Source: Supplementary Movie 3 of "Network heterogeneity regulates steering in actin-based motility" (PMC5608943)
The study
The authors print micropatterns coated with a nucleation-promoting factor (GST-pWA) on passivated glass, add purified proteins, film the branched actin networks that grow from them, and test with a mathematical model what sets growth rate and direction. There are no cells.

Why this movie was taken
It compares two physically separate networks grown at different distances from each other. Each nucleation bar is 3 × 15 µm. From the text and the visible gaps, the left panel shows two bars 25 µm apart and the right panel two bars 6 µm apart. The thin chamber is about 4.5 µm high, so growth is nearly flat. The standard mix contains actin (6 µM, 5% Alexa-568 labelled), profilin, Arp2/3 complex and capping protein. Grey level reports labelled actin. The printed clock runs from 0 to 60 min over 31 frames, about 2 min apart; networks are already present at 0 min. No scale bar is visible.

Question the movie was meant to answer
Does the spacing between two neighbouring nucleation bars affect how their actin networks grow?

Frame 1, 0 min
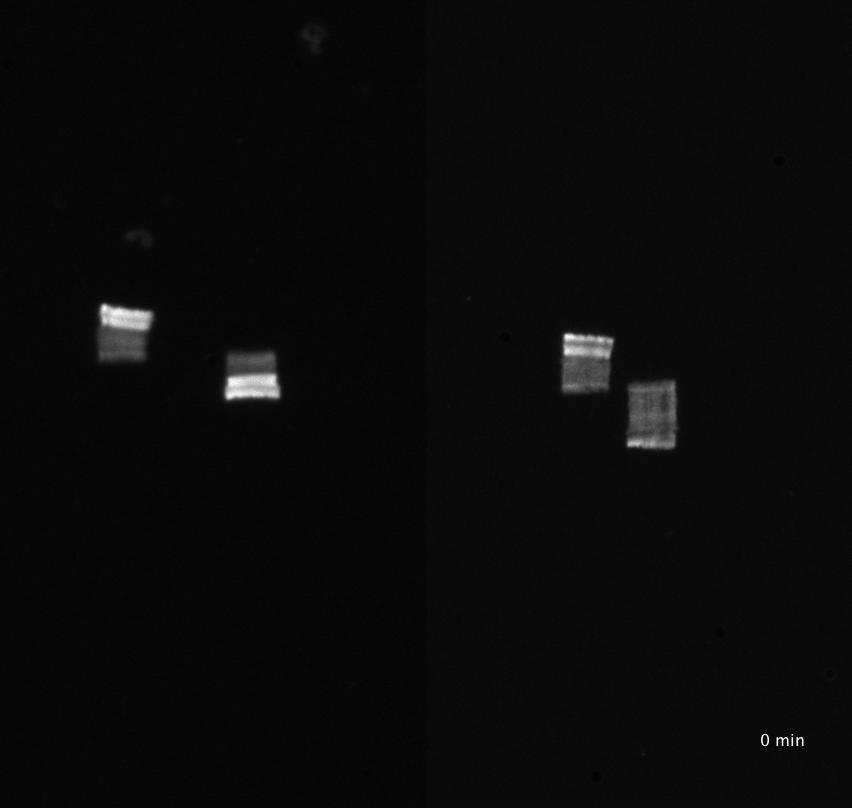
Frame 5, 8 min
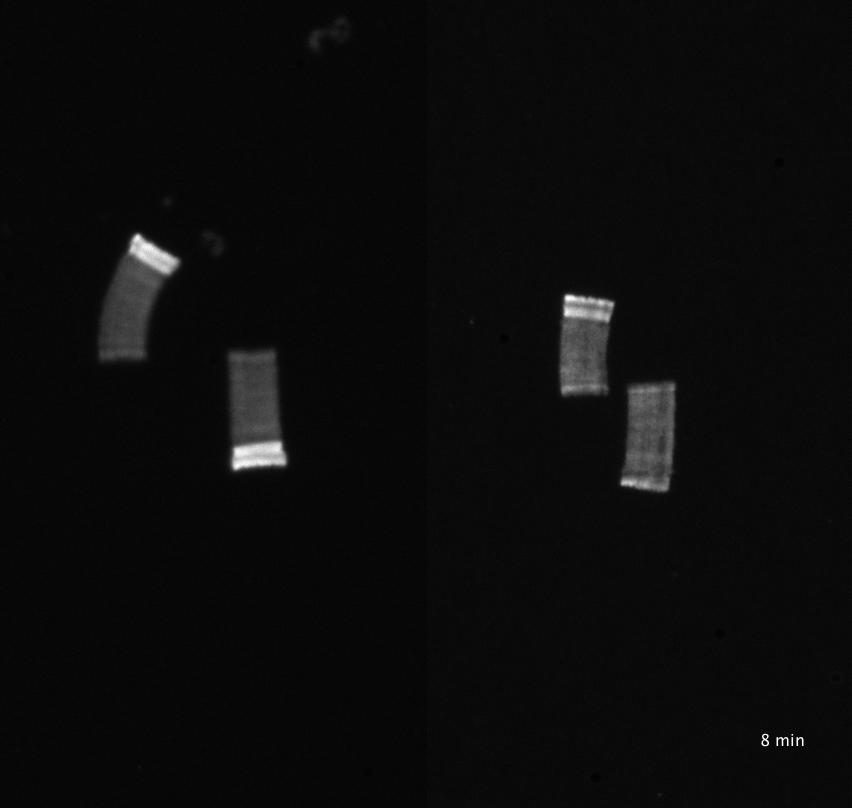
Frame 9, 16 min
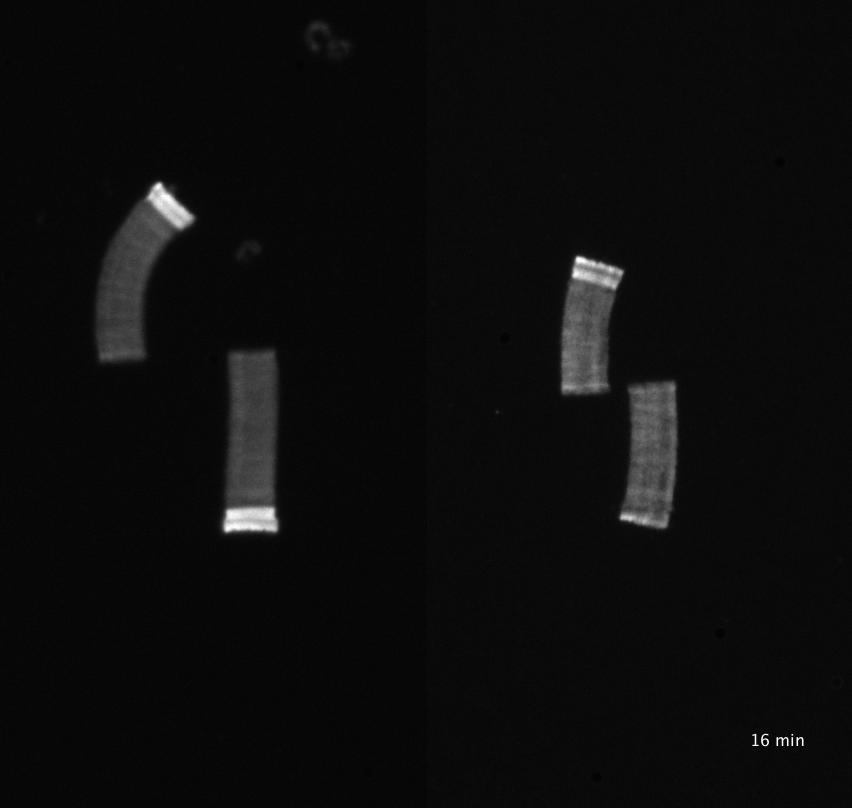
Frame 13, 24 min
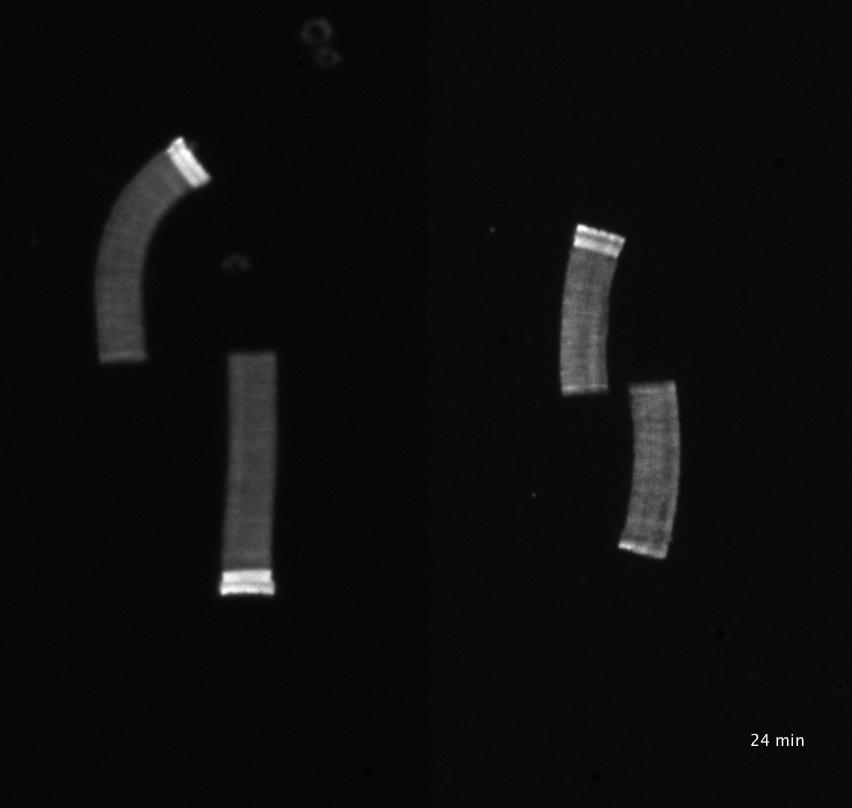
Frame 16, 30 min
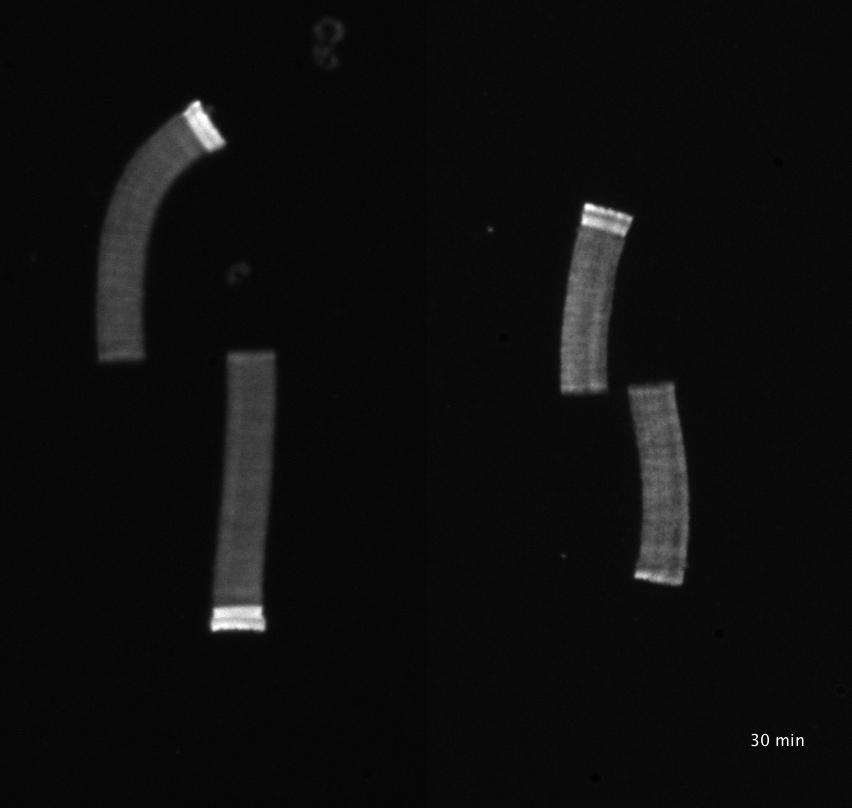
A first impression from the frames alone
The spacing-linked speed gap looks larger than simple two-sink monomer depletion predicts. Frames: close networks lengthen at about 60% of the distant rate early and about half late, and the gap is already full in the first 8 min. Inference: the visible gaps suggest bars lie end to end, so centres are about 21 versus 40 µm apart. In a thin, nearly two-dimensional chamber, depletion falls only logarithmically with distance. With monomer diffusion of tens of µm²/s, a rough estimate gives only about 10-15% more depletion for the close pair. A 40-50% rate drop would then need something more: rate limitation by Arp2/3 complex or another scarce component, denser pWA, a local chamber difference, or a threshold-like response of network growth to monomer level.

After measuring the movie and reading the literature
Close actin networks slow more than depletion predicts
In one pair of close bars, actin networks extend only about 57% as fast as in one pair of distant bars, whereas monomer depletion modelled with the paper's values gives a drop of only 7-10%; the cause of the excess is untested, and differences between preparations are the likeliest.

What is untested comes first. This movie holds one close and one distant pair, no other movie opened varies spacing, and nothing deposited separates spacing from preparation. The cause below is inference.

What is seen: two networks grown from bars 6 µm apart lengthen more slowly than two grown 25 µm apart. At 4 min the distant networks grow at 3.0 µm/min and the close ones at 1.7; at 30 min 2.1 against 1.2; at 56 min 1.5 against 0.74. Both close networks are slower in 7 of 7 windows and the ratio stays near 0.57. The close pair was already longer at clock zero; matching ages by 6-10 min raises the ratio to 0.58-0.76, while matching lengths lowers it to about 0.5.

The reader guessed that depletion should give 10-15%. That roughly holds. The paper's Supplementary Fig. 6 shows about 10% less monomer at the close bars. My rebuilt model gives 7%, and no open-chamber variant exceeded about 14%. It reproduces bar length reasonably: 0.71 and 0.40 predicted; 0.66 and 0.40 in Movie 4 early, 0.79 and 0.36 in the published means. It fails elsewhere: it predicts too little slowing over an hour. Bending gives a mixed result: heads turn toward the neighbour in 4 of 4 networks, as inner-side depletion predicts, but the largest turn is in the distant pair.

The movie overstates the effect. Fig. 2b gives 1.8 ± 0.5 (18 networks, four experiments) against 1.4 ± 0.2 (16 networks, six experiments), a 25% drop. The resampled ratio is 0.65-0.86 if networks are independent; with experiment as the unit, crudely, a 10% drop is not excluded. Fig. 2a's close pair looks like this same pair rotated, so it adds no clear repeat.

My reading, about 60%: depletion supplies 7-10% and preparation differences plus choice of example supply most of the rest. Against it: the population drop still looks larger than the model, the two networks within each pair agree well, and patchy nucleators, which I first favoured, do not track speed within the close pair. A chamber-wide difference or a stronger spacing effect both fit; the second would need a nonlinear response or a second limiting protein.

The nearest paper is the source itself, which reports the slowdown and the simulation but does not compare their sizes. Only that comparison is new. The decisive test is both spacings and single bars interleaved in one chamber, with pWA imaged on every bar.

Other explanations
(a) Linear monomer depletion alone explains the whole movie gap: about 3%. My 3D reaction-diffusion model (D = 13 µm²/s, 300 filaments/µm², Φ = 0.7) gives a ratio of 0.93 at 20-30 min. Across D 1-50, uptake up to a perfect sink and height 3-10 µm it is 0.86-0.96; closed boxes push it upwards with time. For bar length the same model gives 0.71 and 0.40 (30/15, 90/15); Movie 4 gives 0.66 and 0.40 early, 0.72 and 0.43 late; published means give 0.79 and 0.36. Against the model: it underpredicts slowing over time.
Direction test: heads end turned toward the neighbour in 4 of 4 networks (102, 39, 39, 12 degrees), as inner-side depletion would give (model inner/outer uptake 0.95 at 25 µm, 0.90 at 6 µm). But the largest turn is in the distant pair and L-down stays near 0 until about 46 min, so size and order do not follow the model.
(b) Denser close networks: about 10% as sole cause. Twofold density plus spacing gives 0.53. Against: display-noise scaling, rough, suggests they are no denser.
(c) Patchier nucleators: about 5% as sole cause. The paper reports 1.3-fold slowing at low spot density; against, the within-pair test above.
(d) Arp2/3 or capping-protein co-limitation: about 10%. The supplement puts their diffusive supply at 'exactly how much is needed'. Against (inference): one linear diffusing species meets the same geometric bound.
(e) Threshold response: about 5%; by my arithmetic needs a threshold near 0.8 of local monomer.
(f) Age offset as sole cause: about 2%; ratio stays 0.58-0.76. Remaining about 5%: other.

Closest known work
PMC5608943 (source, opened) is nearest: same experiment, same slowdown, same depletion model. Left as new: only the size comparison, 7-10% predicted against about 25% (Fig. 2b) and 43% (movie).
PMC6417862 (opened, keyword passages): same group and assay, local depletion of ADF/cofilin; a dense network lowers its diffusion only a few percent; no spacing test in passages read.
PMC6586355 (opened, keyword passages): branched and linear networks share a common pool; no distance dependence in passages read.
PMC10152149 (opened, keyword passages): bead comets in microwells with limited monomer; no spacing test in passages read.
PMC7148320 (search abstract only): growth-depletion feedback in dense networks.

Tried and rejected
Gap widening with time (ratio 0.50-0.62, no clear trend). Early onset as anomaly (diffusion across 21-40 µm takes roughly 10-30 s at D = 13). Clock offset as full cause. Closed-box depletion as cause (ratio rises). Slower monomer diffusion, down to 1 µm²/s (ratio >=0.86). Patchiness as main cause (fails within the close pair). Direct brightness comparison (panels scaled differently). Bending as a clean depletion signature (direction 4 of 4, sizes disagree).

